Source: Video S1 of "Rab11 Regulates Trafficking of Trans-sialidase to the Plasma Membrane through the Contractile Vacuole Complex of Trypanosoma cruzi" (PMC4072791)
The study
The authors express GFP-tagged Rab11, a small GTPase, or a mutant form of it in the parasite that causes Chagas disease, and test osmotic responses, surface protein traffic and infection of host cells.

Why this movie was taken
It follows a live epimastigote (insect-stage form) overexpressing GFP-TcRab11, stuck to glass with poly-L-lysine, under hyposmotic conditions: isosmotic buffer diluted 1:1 with deionized water to about 150 mOsm. Green is GFP-TcRab11, which earlier work placed at the bladder of the contractile vacuole complex, an osmoregulatory organelle; grey is the transmitted-light image of the cell. Single panel, 60x objective, DeltaVision system, one image per second; 121 frames, so about 2 min if none were dropped. No clock is printed, and it is not stated whether the first frame is before or after dilution. The scale bar is unlabelled; the matching figure gives 10 µm.

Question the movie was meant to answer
Does the appearance of the GFP-labelled compartment change under hyposmotic conditions, and if so how?

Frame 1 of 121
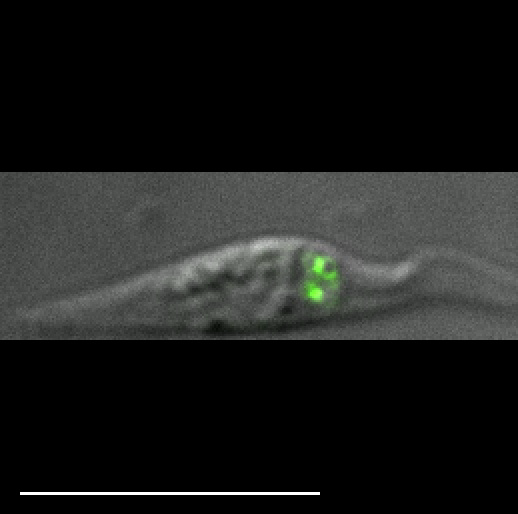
This epimastigote must keep shedding water, because diluting the medium to about 150 mOsm draws water in across a plasma membrane that has no rigid wall. In *T. cruzi*, earlier work assigns this job to the contractile vacuole complex near the flagellar pocket: a central bladder fed by a spongiome of tubules and vesicles. Water follows osmolytes into the complex, partly through an aquaporin, and the bladder discharges toward the pocket. Rab11 is a small GTPase that, when GTP-bound, recruits effectors for membrane traffic; here GFP-TcRab11 marks bladder-associated membrane, so the movie asks whether that compartment fills, empties or rearranges under hyposmotic load.

At this moment the parasite is still slender, tapering to its posterior end, with the flagellum leaving the other end. TcRab11 is confined to a patch roughly 1 by 2 µm at the anterior of the cell body, as expected for the complex. Within it, two intense spots sit about 1 µm apart amid fainter label, and a small unlabelled round space beside one spot is partly bordered by label. That space could be a bladder lumen, but one frame cannot show whether it is filling or emptying, nor whether dilution has already begun.

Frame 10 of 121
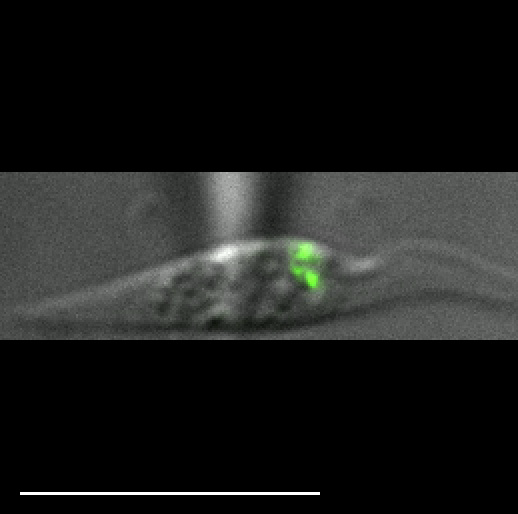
The parasite is rocking on its attachment, probably driven by its flagellum, while the TcRab11 membranes stay gathered at the anterior complex; these ten seconds show no clear filling or discharge. The posterior tip holds its place, but the anterior cell body and flagellar base shift by roughly 0.5 to 1 µm. The body does not visibly swell.

The TcRab11 pattern alternates between two separate spots and a more connected mesh. The small unlabelled space comes and goes with it: lost by frame 4, back by frame 7, still present at frame 9, and not resolved now. The contractile vacuole of *T. cruzi* is reported to cycle over about a minute, so emptying and refilling within seconds is less likely than a tilting cell carrying a persistent lumen through the focal plane. Cytoplasmic granules also change sharpness, which supports this. Rapid remodelling of small vesicles remains possible. The present disappearance is especially weak evidence, because an out-of-focus object disturbs the transmitted image as the cell shifts.

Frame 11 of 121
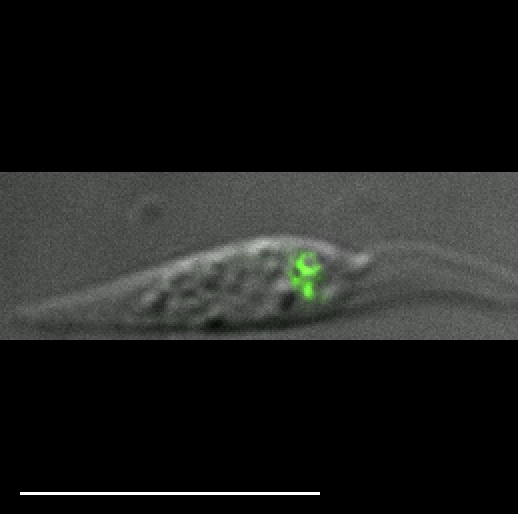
TcRab11 now outlines what is probably a small fluid-filled compartment of the contractile vacuole complex. Within one second its membranes have gone from two compact patches to an incomplete ring around an unlabelled space about 0.3 to 0.4 µm wide. A second, smaller gap lies on the posterior side, and an intense spot remains below. This is the pattern expected if the GTPase sits on the limiting membrane and is excluded from the lumen, though a space this small is close to the resolution limit.

A lumen reappearing this quickly favours the earlier reading that a persistent compartment slips in and out of focus. The cytoplasmic granules sharpen and the flagellar base shifts slightly at the same moment, so the parasite has probably tilted again. Two gaps suggest several vesicles or a folded bladder rather than one smooth sphere. Refilling is not shown, and the cell body does not clearly swell.

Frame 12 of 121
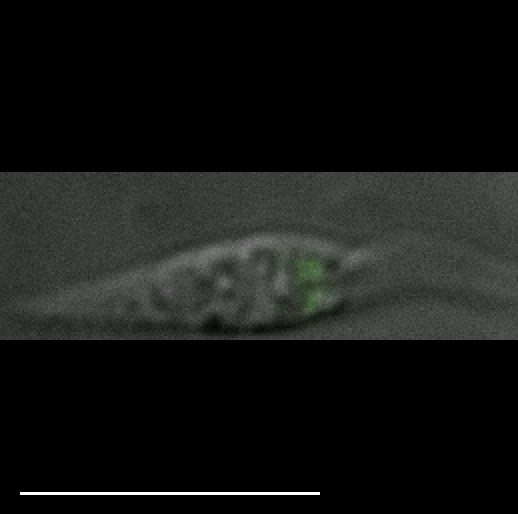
The parasite probably did not lose its TcRab11 in this second. The signal falls to about a third, but the transmitted image, including empty background, darkens by about a quarter at the same step, so a change in acquisition, display scaling or focus must contribute, and brightness cannot be compared across it. TcRab11 release from membrane into cytosol remains possible but is not shown.

What survives is the arrangement: two hazy TcRab11 patches still lie about 1 µm apart at the anterior complex. The ring and its lumen are no longer resolved, which is not evidence of bladder discharge.

The anterior body now looks blunter, with coarser internal structures, and measures about 3.2 µm deep after a steady 3.1 µm until now. The study's companion hyperosmotic movie shows the same kind of step, darkening with defocus, at its frame 11, so both probably record a change of medium about ten seconds in. Water entry could then be starting here, but no frame shows the addition, and a tilt or refocus would also reshape the outline; progressive deepening would support swelling.

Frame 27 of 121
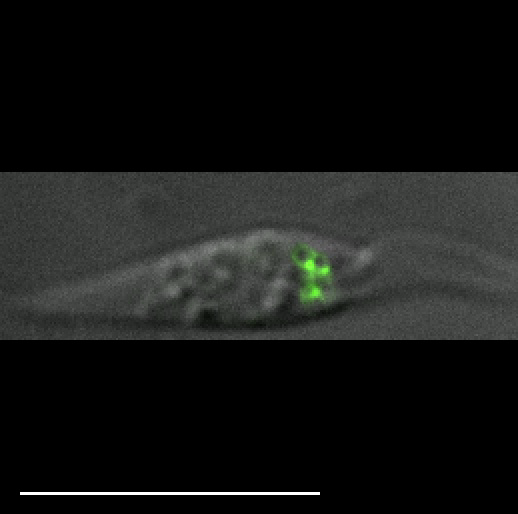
TcRab11 is still on the contractile vacuole membranes, and these now look like a cluster of small vesicles or bladder lobes rather than one swollen bladder. Its signal is strong again within one second, dims at frames 16 and 18, all but vanishes at 23, and is back at full strength at 24, while the transmitted background stays about as dark as in frame 12. Such rapid, complete recovery makes defocus of a rocking cell far more likely than lasting release into the cytosol.

Two TcRab11-bordered lumens now sit side by side, each about 0.55 µm from wall to wall, with intense label where their walls meet and another spot about 1 µm away. The anterior one lies where a similar lumen lay before frame 12 and reappears there at 17, 21 and 24, so it is probably the same compartment; its posterior neighbour is newly resolved. Rings also appeared at both ends of the cluster in frame 17. Fusion, budding or filling is possible, but no single ring can be followed growing or collapsing.

The body looks thinner while blurred at frames 18 to 23, then measures 3.2 to 3.3 µm deep again at 25 to 27. It has not rounded progressively since frame 12, but stays slightly deeper than in the first ten seconds.

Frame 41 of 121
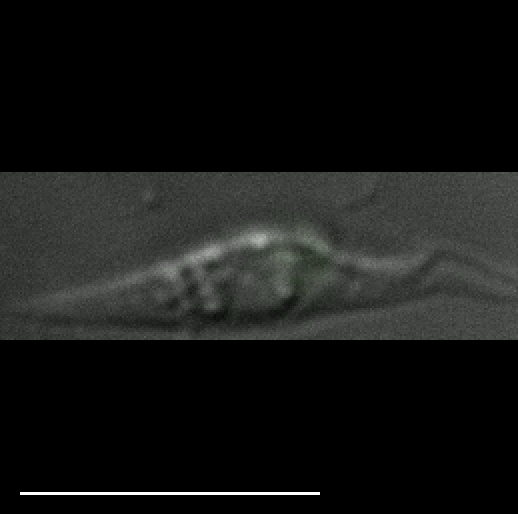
The contractile vacuole complex has probably been carried out of focus, rather than having discharged or lost its TcRab11. By frame 41 the label is only a faint haze across the anterior body, two seconds after a bright mesh. The cell edge and granules change appearance at the same time, and the flagellum takes on a sharper bend, consistent with the cell tilting or lifting. Emptying should collapse a lumen but leave labelled membrane behind, while release into the cytosol should spread signal through the whole body; here the haze stays anterior. A focus drift could look the same.

Before that, TcRab11 again bordered two adjacent lumens in frame 34, much as in frame 27, although only the more posterior one was clear in frame 29. By frame 36 the anterior ring was sharp while its neighbour faded. The recurring pair supports separate, lasting compartments at different depths. Neither lumen clearly grows, so filling remains unproven.

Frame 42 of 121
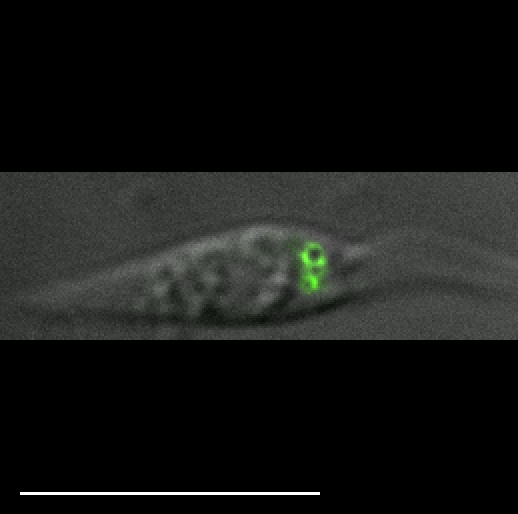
TcRab11 never left the contractile vacuole membranes. Within one second the haze of frame 41 is replaced by an intense, nearly closed ring around an unlabelled lumen, with a smaller, dimmer gap next to it and a bright spot at the far end of a cluster about 1.7 µm long. Rab recruitment from the cytosol and assembly of a whole compartment in that time is unlikely. The granules and flagellum change appearance in the same step, so the complex has most likely come back into focus, as frame 41 suggested.

This is among the clearest evidence here that TcRab11 coats the limiting membrane and is excluded from the fluid inside. The main lumen is still only about 0.4 µm across, close to earlier estimates, so it shows no clear filling. The anterior body looks blunt again, as in frame 12; since that shape comes and goes with apparent tilt, it is poor evidence for swelling.

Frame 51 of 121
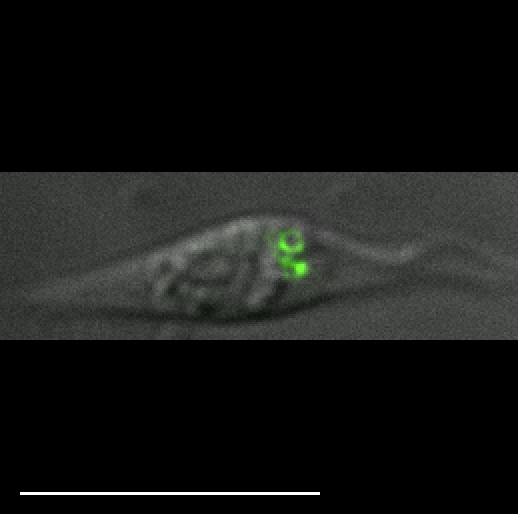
The largest TcRab11-coated compartment holds its volume over these seconds instead of filling or discharging. The cluster blurs at frame 43, shows three lumens at once at 44, blurs again at 45, and from 46 to 51 the main ring stays resolved at about 0.62 µm from wall to wall. That is barely above the 0.57 µm of frames 1 to 42, so any growth is close to the resolution limit. This is the best stretch so far for following one compartment, and it favours a persistent vesicle or bladder lobe over rapid cycling, although five seconds could be a small part of a contraction cycle of about a minute.

The rest of the cluster changes arrangement: a fainter ring lies on the posterior side at frames 46 and 47, and the small gap seen at 48 and 49 becomes an open notch between the ring and an intense spot at 51. Rotation probably explains this, since the complex shifts about 0.8 µm and the flagellum sharpens into focus together, but separation of connected membranes cannot be excluded. The body averages about 3.3 µm deep, roughly 0.2 µm more than at the start, which could be slow swelling or a turn of the cell.

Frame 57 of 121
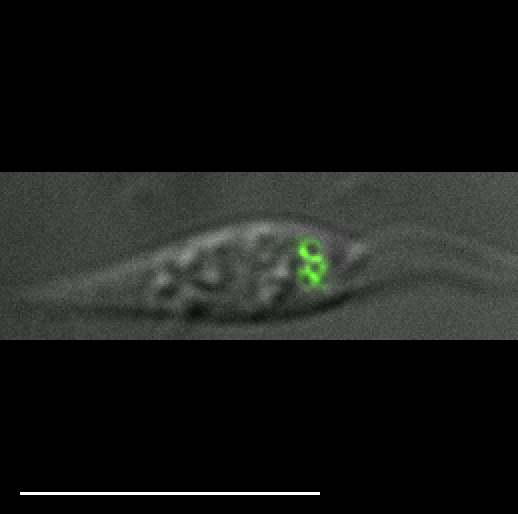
The contractile vacuole complex keeps at least three TcRab11-coated compartments, probably several vesicles or lobes of a folded bladder. The largest stays about 0.6 µm from wall to wall and is recognisable through these six seconds, its label faint toward the flagellum at frames 54 and 55 and more even at 56. Small gaps are already present beside it at 53 to 56, and in the last second the intense spot at the other end opens into two smaller lumens sharing bright walls. That spot was therefore probably overlapping membranes of small compartments, although rapid fission or filling there cannot be excluded.

The arrangement follows the cell's pose. At frame 56, the complex, cell outline and flagellum closely resemble frame 51, and the ring-plus-spot pattern returns with them; at 57 all change together. Such reversibility favours rocking with the flagellar beat and weakens the membrane separation considered at frame 51. Discharge is not evident. The body is now about 3.4 µm deep on average against 3.1 µm in the first ten seconds, so slight swelling is plausible, though rotation could mimic it.

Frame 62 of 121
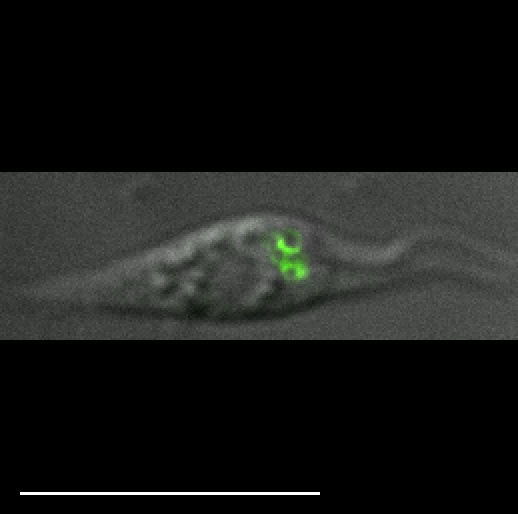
The contractile vacuole complex keeps its largest TcRab11-coated compartment, with no completed filling or discharge in these five seconds. It measures 0.60 to 0.63 µm from wall to wall throughout, a difference too small to count as growth. The limiting membrane is sharpest as a nearly closed ring at frame 60, then becomes a crescent, strong on the posterior side and faint toward the flagellum, by frame 62. Discharge would be expected to shrink the lumen, but it remains open, so the faint side is probably tilted out of focus.

The smaller compartments form a honeycomb at frame 59 and look more compact at 61, but one on the posterior side stays open in every frame from 58 to 62. The complex shifts about 0.8 µm toward the posterior as the flagellar base sharpens. However, the flagellum looks similar at frames 59 and 62 while the label differs, so pose alone, favoured at frame 57, may not explain everything; depth differences or small-vesicle remodelling remain possible. The body holds the greater depth reached by frame 57, about 3.4 µm.

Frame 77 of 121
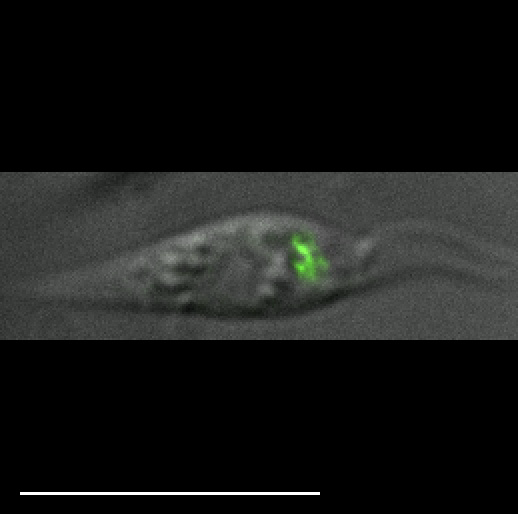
The contractile vacuole complex loses its recognisable large TcRab11-coated lumen here, within about three seconds, making this the best candidate so far for emptying, though discharge is not proven. The limiting membrane measures about 0.6 µm from wall to wall up to frame 73, often fainter on its flagellar side, and is a nearly closed ring again at 74, at full size. It blurs at 75, looks smaller and weakly outlined at 76, and is gone at 77, where the label forms a bright, folded band about 1.7 µm long. A smaller compartment on its posterior side stays open at 77, so the whole cluster has not collapsed.

A collapsing bladder should leave crumpled labelled membrane, as this band could be; electron microscopy of *T. cruzi* shows the emptied vacuole as a flat, lamellar sac (PMC11287019). The granules at 77 closely match those at 72, when the ring was present, so pose explains this change less easily than the frame 41 haze. However, a dark space still lies near the lost ring's place in the transmitted image, so the labelled wall may only have slipped in depth. Gradual regrowth of a lumen would favour emptying; sudden return at full size would favour focus. The body stays about 3.4 µm deep.

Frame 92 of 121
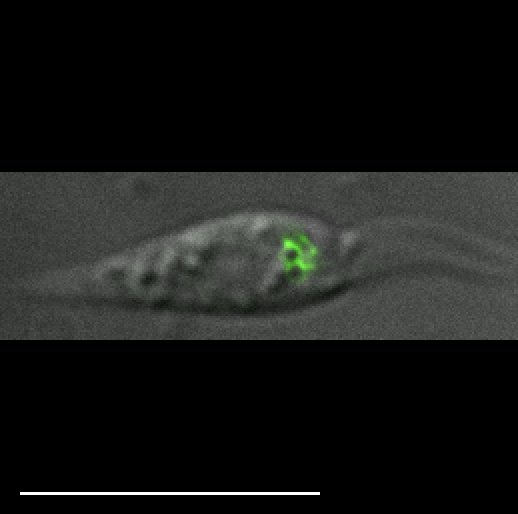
The ring now prominent in the contractile vacuole complex is probably not the large lumen lost at frame 77 but its smaller posterior neighbour, which never closed. That neighbour can be followed through nearly every frame from 77, reads 0.5 to 0.6 µm from wall to wall up to 82, widens to roughly 0.6 to 0.7 µm around 83 to 88, and is about 0.6 µm at 92. This could be modest filling, but the change is close to the resolution limit. Another compartment becomes resolved away from the cell edge at 86 to 88, about 0.53 µm wide, and is nearly closed again at 92.

The large lumen's own ring does not return, although partial label borders a space near its former place at 86 and 87. Two dark round spaces with little label lie under the cell edge by transmitted light at 78 to 84, one close to where the lost ring was. That makes a fluid compartment whose TcRab11-coated wall has left focus more likely than complete discharge, although one of the spaces could be a different vacuole.

The complex moves toward the posterior by frame 85 and partly back while the flagellar base and granules change appearance, which fits a turning cell. The body holds about 3.4 µm in depth until 91, giving no sign of further swelling.

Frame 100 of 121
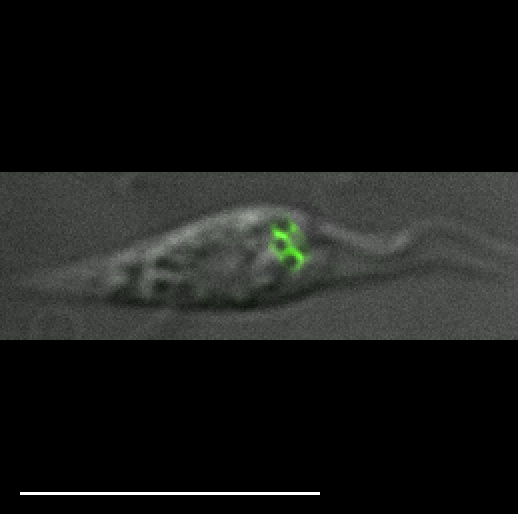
The contractile vacuole complex maintains at least two neighbouring TcRab11-coated compartments over these eight seconds, with neither clearly filling nor discharging. The one followed since before frame 77 stays close to 0.6 µm from wall to wall: it blurs at frame 93, is sharp again at 96 and is still recognisable at 100. Its neighbour, farther from the cell edge, is already nearly ringed at 92, fades while the cluster blurs, returns at 96 to 97 and is the sharper of the two at 99, when the first ring looks uneven. It is almost as wide, 0.57 to 0.60 µm. At 100 both are open beside each other, with a third, less complete lumen nearer the cell edge.

The shared order and spacing favour lasting vesicles or connected bladder lobes, but neither of these is the large lumen lost at frame 77, so they do not settle its fate. The flagellar base looks similar from 96 to 99, so the neighbour's sharper wall could reflect a slight depth change or local membrane remodelling. By 100 the complex and flagellum shift together, which fits rocking. The body is about 3.3 µm deep, slightly less than before frame 92, which could be early volume recovery or rotation.

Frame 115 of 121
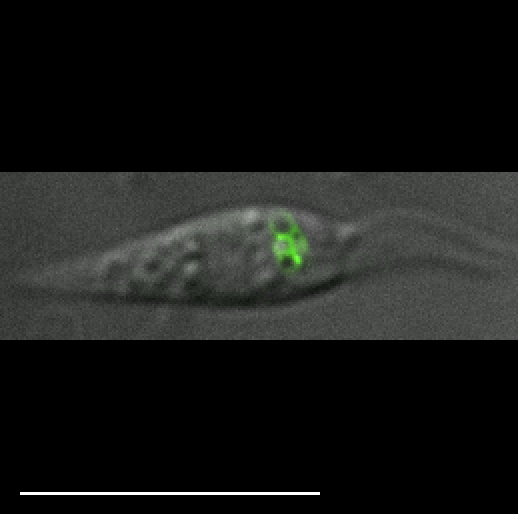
The contractile vacuole complex keeps at least three TcRab11-coated compartments, and the one farthest from the cell edge has slowly come to look larger. Its wall-to-wall width was about 0.57 µm at frames 92 to 98, 0.60 to 0.62 µm at 107 to 113, and 0.63 µm at 115, while the central lumen beside it stayed close to 0.6 µm. Gradual filling would do this; so would a sphere drifting until its widest section is in focus, and its ring does sharpen.

The compartment nearest the cell edge now shows most of its limiting membrane. Its lumen was already present: a dark round space, visible by transmitted light, sits there with only partial label at frames 103, 107 and 113, then gains a thin, incomplete ring at 115. A tilt bringing its wall into focus is more likely than new assembly, though fresh TcRab11 recruitment to that membrane cannot be excluded.

The central and opposite lumens fade into a hazy mesh at 110, reappear at 113 in much the same order as at 100, and persist at 115. Such recovery supports lasting vesicles or bladder lobes over repeated fusion or discharge. The body stays about 3.3 µm deep.

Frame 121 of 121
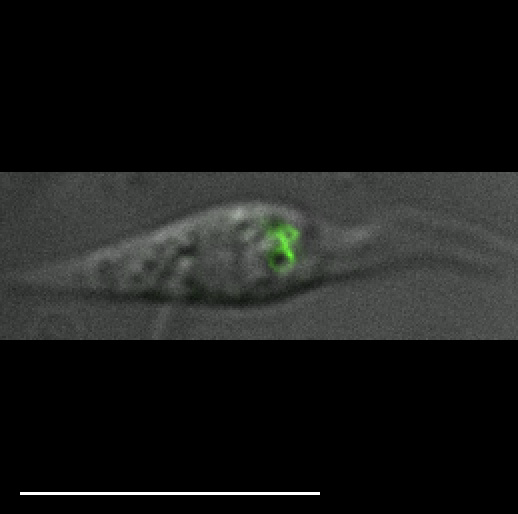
The contractile vacuole complex ends the movie as a cluster of TcRab11-coated compartments, one of them probably still filling and none seen to discharge. The compartment farthest from the cell edge is the easiest to follow: its wall is nearly closed at frame 118, blurs with the whole cluster at 119, and returns at 120 and 121. It is now about 0.65 µm from wall to wall, against roughly 0.53 to 0.57 µm when first resolved at 86 to 92. That is steady growth by about a fifth, unless its widest section has merely come into focus. The flagellum bends differently at 119 and recovers at 120, so rocking probably explains that blur.

The edge compartment loses its ring within a second at 116, and its dark space is partly bordered again at 120. That reversal weakens the fresh TcRab11 recruitment considered at frame 115. A small loop toward the flagellum, seen at 117 and again at 120 and 121, could be another vesicle or a membrane fold.

Under hyposmotic conditions, then, the labelled membrane keeps changing appearance while staying on the complex. Real fusion or small volume cycles may be mixed with the motion. If the step at frame 12 was the dilution, the first eleven frames are a short baseline, but one moving cell in one focal plane cannot attribute the changes to it.

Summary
In *T. cruzi*, water entering under hyposmotic conditions is collected by the contractile vacuole complex and discharged toward the flagellar pocket. GFP-TcRab11, a membrane-traffic GTPase, stayed on this anterior complex for the whole movie (about 2 min at one frame per second); near-complete losses at frames 23 and 41 reversed within a second and were defocus. From frame 1 it bordered a lumen about 0.57 µm from wall to wall, paired with a second at 27 s. The first could be recognised at intervals until about 76 s, reaching roughly 0.63 µm, with three or more compartments open together at 44 s and 57 s. Its ring disappeared between 74 and 77 s. The ring prominent at 92 s was a smaller neighbour that had stayed open throughout. Another compartment widened from about 0.53 µm at 86 s to 0.65 µm at 121 s. The label probably coats limiting membranes and is excluded from the fluid. Rocking and focus shifts explain many changes, and no complete fill-and-discharge cycle could be followed.

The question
Partly answered. The TcRab11 compartment does change appearance, shifting among compact spots (4, 14), clustered small vesicles or lobes (27, 57), a prominent ring (42, 51, 67), a folded band (77) and several adjoining rings (100, 115, 121), while staying on the complex. The main ring widened by about a tenth between frames 1 and 74, and the far compartment by about a fifth between 86 and 121. That direction fits electron microscopy, in which hyposmotic stress makes the central vacuole larger and rounder (PMC11287019), but it is close to the resolution limit. Frames 74 to 77 are the best candidate for emptying, unproven, because a dark round space stayed nearby in the transmitted image. Dilution time is not stated; a brightness and focus step at frame 12, matched at frame 11 of the companion hyperosmotic movie, suggests about ten seconds in. Several adjoining rings also appear in that movie, so they are not specific to hyposmotic stress, and one cell cannot attribute the changes to it.

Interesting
1. Several TcRab11-coated lumens coexist (frames 44, 57, 100, 115). The bladder may be lobed, or may be supplied by separate vesicles that fuse with it. I am fairly sure of multiple lumens in the optical plane, unsure of their connections. In the companion hyperosmotic movie, adjoining rings in a steadier parasite appear to become one large ring over about ten seconds (97 to 109), so real merging may be possible. Fast volumetric imaging, photobleaching of one ring, or electron tomography would test this.

2. TcRab11 coats the membranes unevenly, brightest where walls meet (27), and the edge compartment often shows only partial label (103 to 113). This could mark fusion or tethering domains, but overlapping membranes may suffice; confidence is low. A second membrane marker and super-resolution imaging would help, as would comparison with the Rab11 mutant.

3. The body's depth has a time course: steady at 3.1 µm for eleven frames, 3.2 µm after the step at frame 12, about 3.4 µm from 60 to 91 s, then about 3.3 µm to the end. This resembles swelling followed by slight volume recovery, as expected after dilution, but a slowly turning cell could produce it; confidence is moderate to low. Three-dimensional volume measurement through a timed dilution would decide.

